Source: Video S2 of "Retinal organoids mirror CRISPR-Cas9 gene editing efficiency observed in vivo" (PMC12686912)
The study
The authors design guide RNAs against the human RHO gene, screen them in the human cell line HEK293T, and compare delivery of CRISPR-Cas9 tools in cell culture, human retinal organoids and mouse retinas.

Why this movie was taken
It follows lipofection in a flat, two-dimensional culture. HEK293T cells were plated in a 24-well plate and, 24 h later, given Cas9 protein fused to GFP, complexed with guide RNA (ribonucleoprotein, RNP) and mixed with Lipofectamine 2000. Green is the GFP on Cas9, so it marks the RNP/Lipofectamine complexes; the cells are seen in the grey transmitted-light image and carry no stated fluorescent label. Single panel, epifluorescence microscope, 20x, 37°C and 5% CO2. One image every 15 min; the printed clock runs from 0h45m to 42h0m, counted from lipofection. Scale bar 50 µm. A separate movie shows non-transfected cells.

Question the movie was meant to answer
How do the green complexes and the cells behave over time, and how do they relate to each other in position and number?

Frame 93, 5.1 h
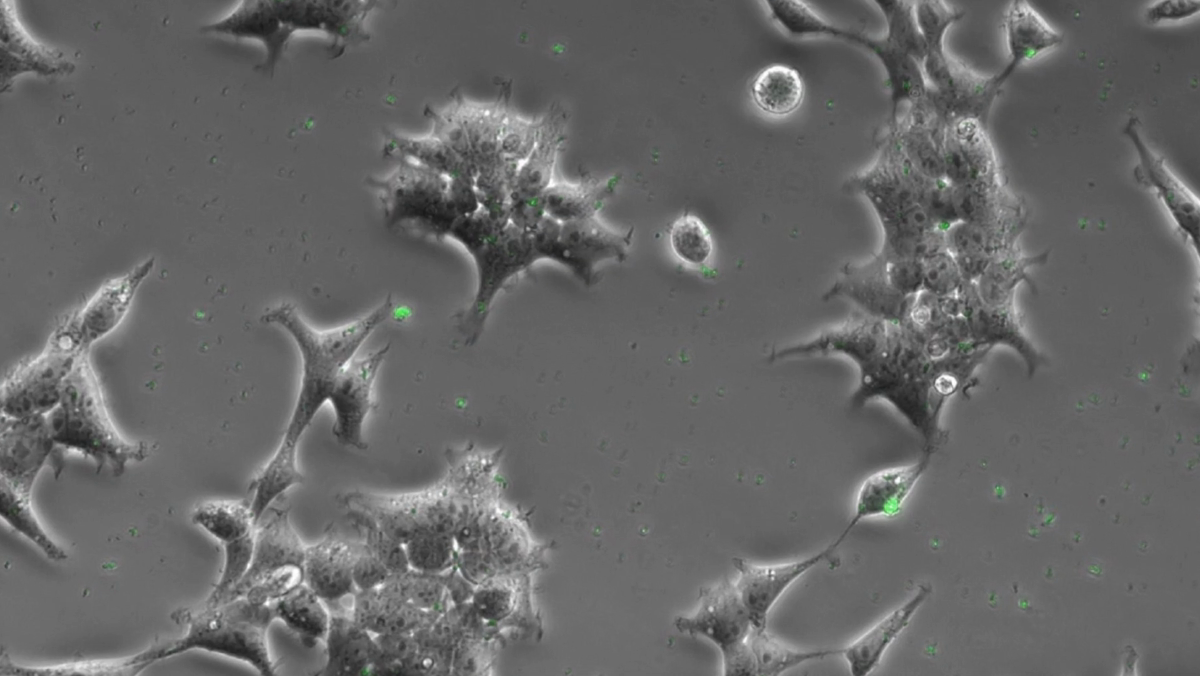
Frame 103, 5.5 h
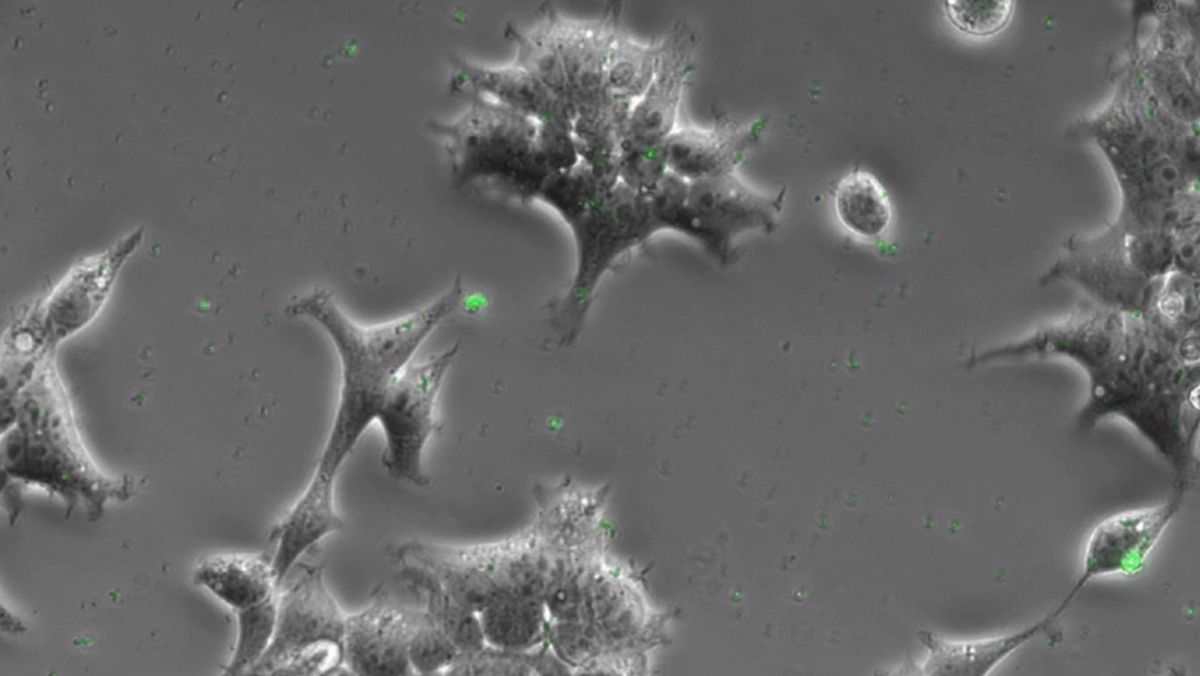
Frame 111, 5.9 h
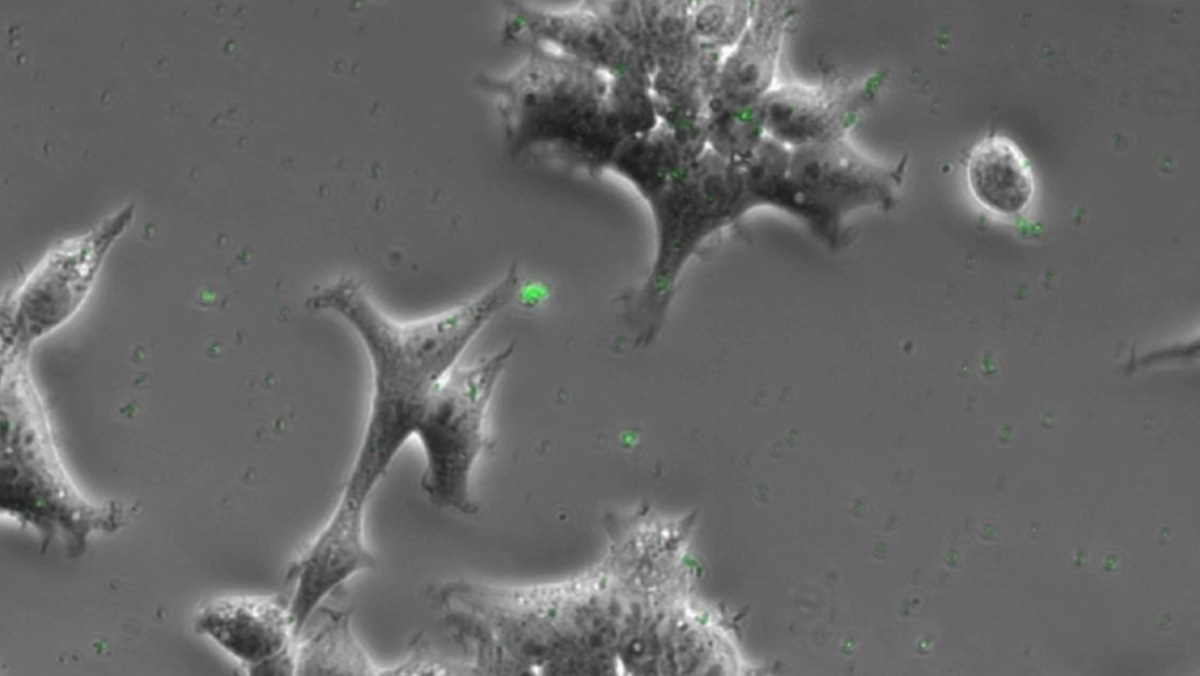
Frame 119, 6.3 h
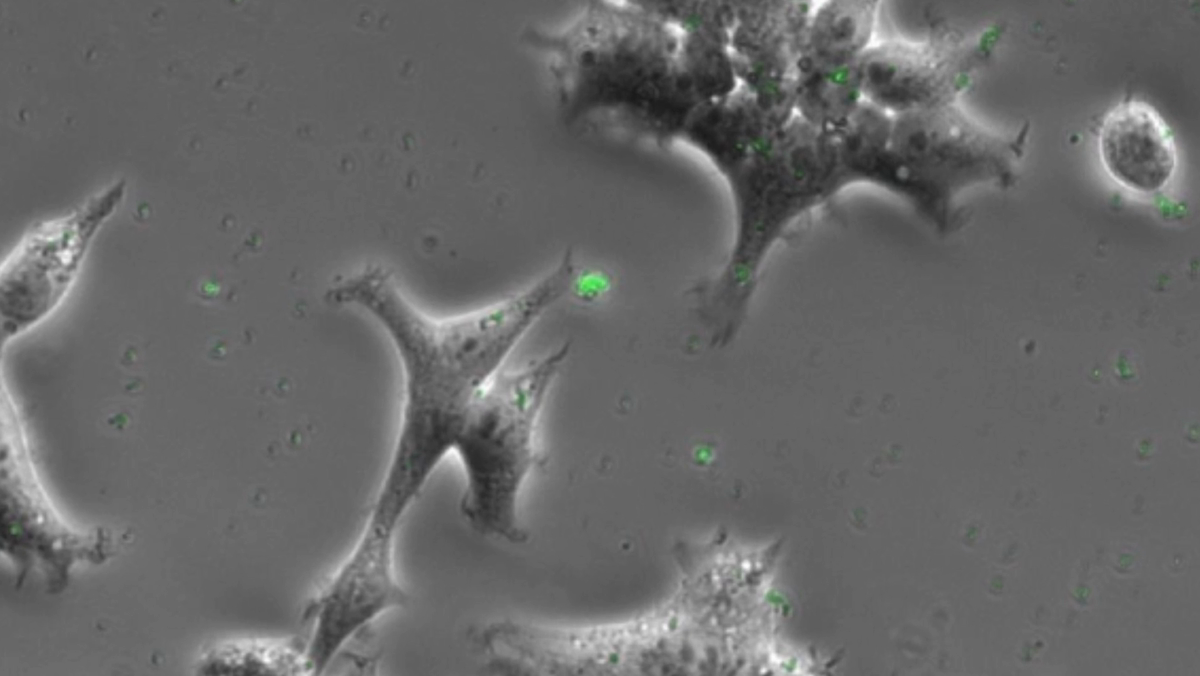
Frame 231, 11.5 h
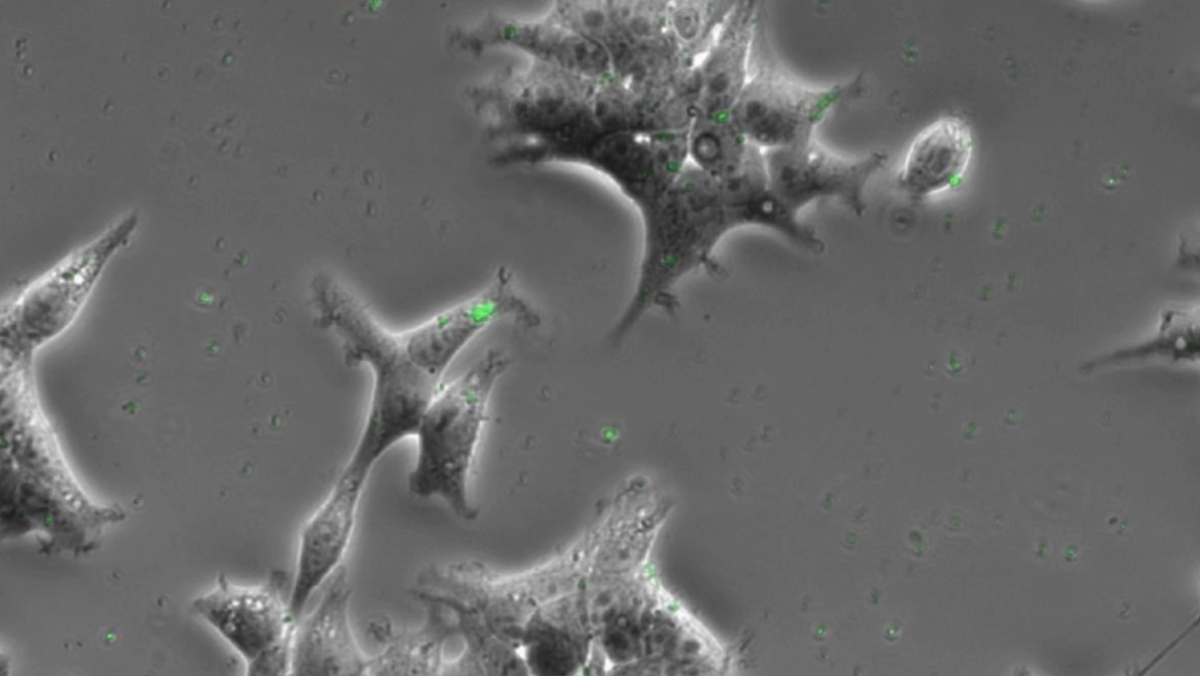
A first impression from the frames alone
Moving cell margins clear the substrate of complexes. Substrate puncta stay fixed and keep their brightness for many hours, then disappear as a cell margin arrives. In the tracking behind the notes, all 48 fixed puncta that started away from cells vanished, 47 with a cell within 5 µm. GFP clusters sometimes brighten inside the advancing edge. Dosing may therefore continue for more than 20 h through migration, not only by early sedimentation, so exposure time depends on cell density and motility.

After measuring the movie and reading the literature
Passing cells sweep gene-editing particles off the dish
In one movie, 76 of 77 bright gene-editing particles lost from the dish before 27 hours went when a cell was within about 10 µm, most of them shifting toward that cell, although about a quarter of close cell approaches (20 of 73) left the particle behind.

Lipofection is usually pictured as a dose that lands on cells. Here, particles that miss the cells lie on the dish, and passing cells remove most of them.

The limits come first. This is one field of one movie, with no repeat. Removal is not certain on contact: of 73 approaches within 5 µm, 53 ended in loss and 20 left the punctum behind, mostly brief touches. Some puncta stayed for hours under the cell mask and two reappeared. Widefield images cannot show entry into cells, and no editing was measured per cell.

Within those limits the effect is strong. I tracked 134 fixed puncta, with cells outlined without using the green channel; the control movie gave no detections. Untouched bright puncta held their brightness to 28 h. Of 77 bright losses before 26.75 h, 76 came with a cell within 10 µm (53% expected from shuffled times) and 62 within 5 µm (40% expected); only one came in about 832 punctum-hours farther away. The 5 µm count ranges from 45 to 73 of 77 with the mask setting, so the first reader's 47 of 48 is too sharp.

The signal moves rather than being hidden. Green left the site within one frame and rose on the cell side in 35 of 48 events, well above matched sites without a punctum. The rise is brief: its median is gone within an hour, so lasting brightening of the cell edge is not supported. Ground that cells visited and left carried fewer puncta at all nine overlapping times, from 19 to 1 at best and 10 to 5 at worst, while unvisited ground did not empty.

Late pickup is real: 31 of 77 bright losses fall between 16 and 26.75 h, when almost nothing new appears on open ground. Late dosing is partly supported. The substrate held only about a quarter of detected green at 7 h, and cell green rose more than the ground lost. Activity of late Cas9, and any effect of density or motility, is untested.

The source paper states settling, movement toward complexes and loss by the end, and shows one captured aggregate; I found no counts there. I found no attraction: 90 puncta were covered no sooner than matched ground. Clearing of particles by migrating cells is known. What remains new is its measurement in ordinary Cas9 lipofection. The decisive test is washing off settled aggregates at about 6 h, then measuring uptake and editing.

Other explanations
1. Cells only hide puncta. Against: visited ground has fewer puncta at 9/9 times after cells leave, and 47/93 bright losses came before sustained mask cover. For: 2 puncta did reappear. Under 5% as main cause.

2. Bleaching, dissolution or spontaneous detachment coinciding with growing cover. Against: 1 loss in about 832 punctum-hours beyond 10 µm and the shuffle test. Under 3% before 26.75 h; cannot be excluded after about 29 h.

3. Approaching cells bring their own green, which would fake the transfer. Tested with sham sites: they changed by -20 to +31 against +247, real above sham in 35-37/48. Disfavoured as the average explanation, but not for each event.

4. Pushed outward or washed away. Against: the away side does not gain. For: 13/48 events lack cell-side gain. Possible for a minority.

5. Held on the cell surface rather than taken in. Not excluded; about 30%.

6. Cells attracted to complexes, one reading of the source's 'moved toward'. Not found: 90 bright puncta were covered no earlier than nearby ground at equal starting distance (median difference 0.0 h, p=0.82; mean 18.9 h vs 19.4 h, null 17.8-20.8 h). The null range leaves room for a small bias; chance encounter about 85%.

7. Continued settling directly onto cells. Not excluded, and cell green rises far more (about 99,000) than substrate green falls (about 18,000) from 4.75 to 25 h, so pickup from visible ground does not account for most of the cell-associated rise.

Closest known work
Nearest opened paper: PMC5691206 (passages read). Spreading cell aggregates clear microparticle-coated substrates; edge cells internalise the beads and leave a cleared film. Same: moving cell edges empty the substrate. Differs: beads on a prepared coating and a spreading aggregate, with confocal images of uptake. Left as new here: the same behaviour for settled Cas9 RNP/lipid aggregates in ordinary lipofection of sparse HEK293T islands, with single-punctum loss against cell distance, pickup after visible settling has slowed, and 20/73 approaches that fail to clear.
Abstract only: PMC2195451 (phagokinetic track assay); PMC4311695 (no significant uptake and no directed migration on gold-nanorod substrates, a counter-example); PMC6374293 (substrate-mediated gene delivery); PMC8911762 (settling and nanorod uptake per cell).
Not available: 'Nanovacuums' (Yang 2013), seen only in the reference list of PMC5691206; a targeted search did not return it.

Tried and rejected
Whole-frame green registration was unreliable once cells carried green; a small local search per punctum was used instead. The unfiltered set of 133 losses gave only 87 within 5 µm and 17 beyond 10 µm; restricting to bright puncta removed nearly all far losses, and I attribute the rest to dim signals near threshold (inference). The mass balance did not close. Attraction of cells to puncta was not found. Lasting brightening inside the edge was rejected: the gain is gone by median within 1 h. In my first draft I quoted only the strongest visited-ground time (19 to 1); all nine are now given. The sham control for approaching green cells was added on review and repeated with new draws away from the punctum. One robustness run returned nothing and was redone smaller. No direct report in lipofection was found, but search covers only titles and abstracts of open papers.

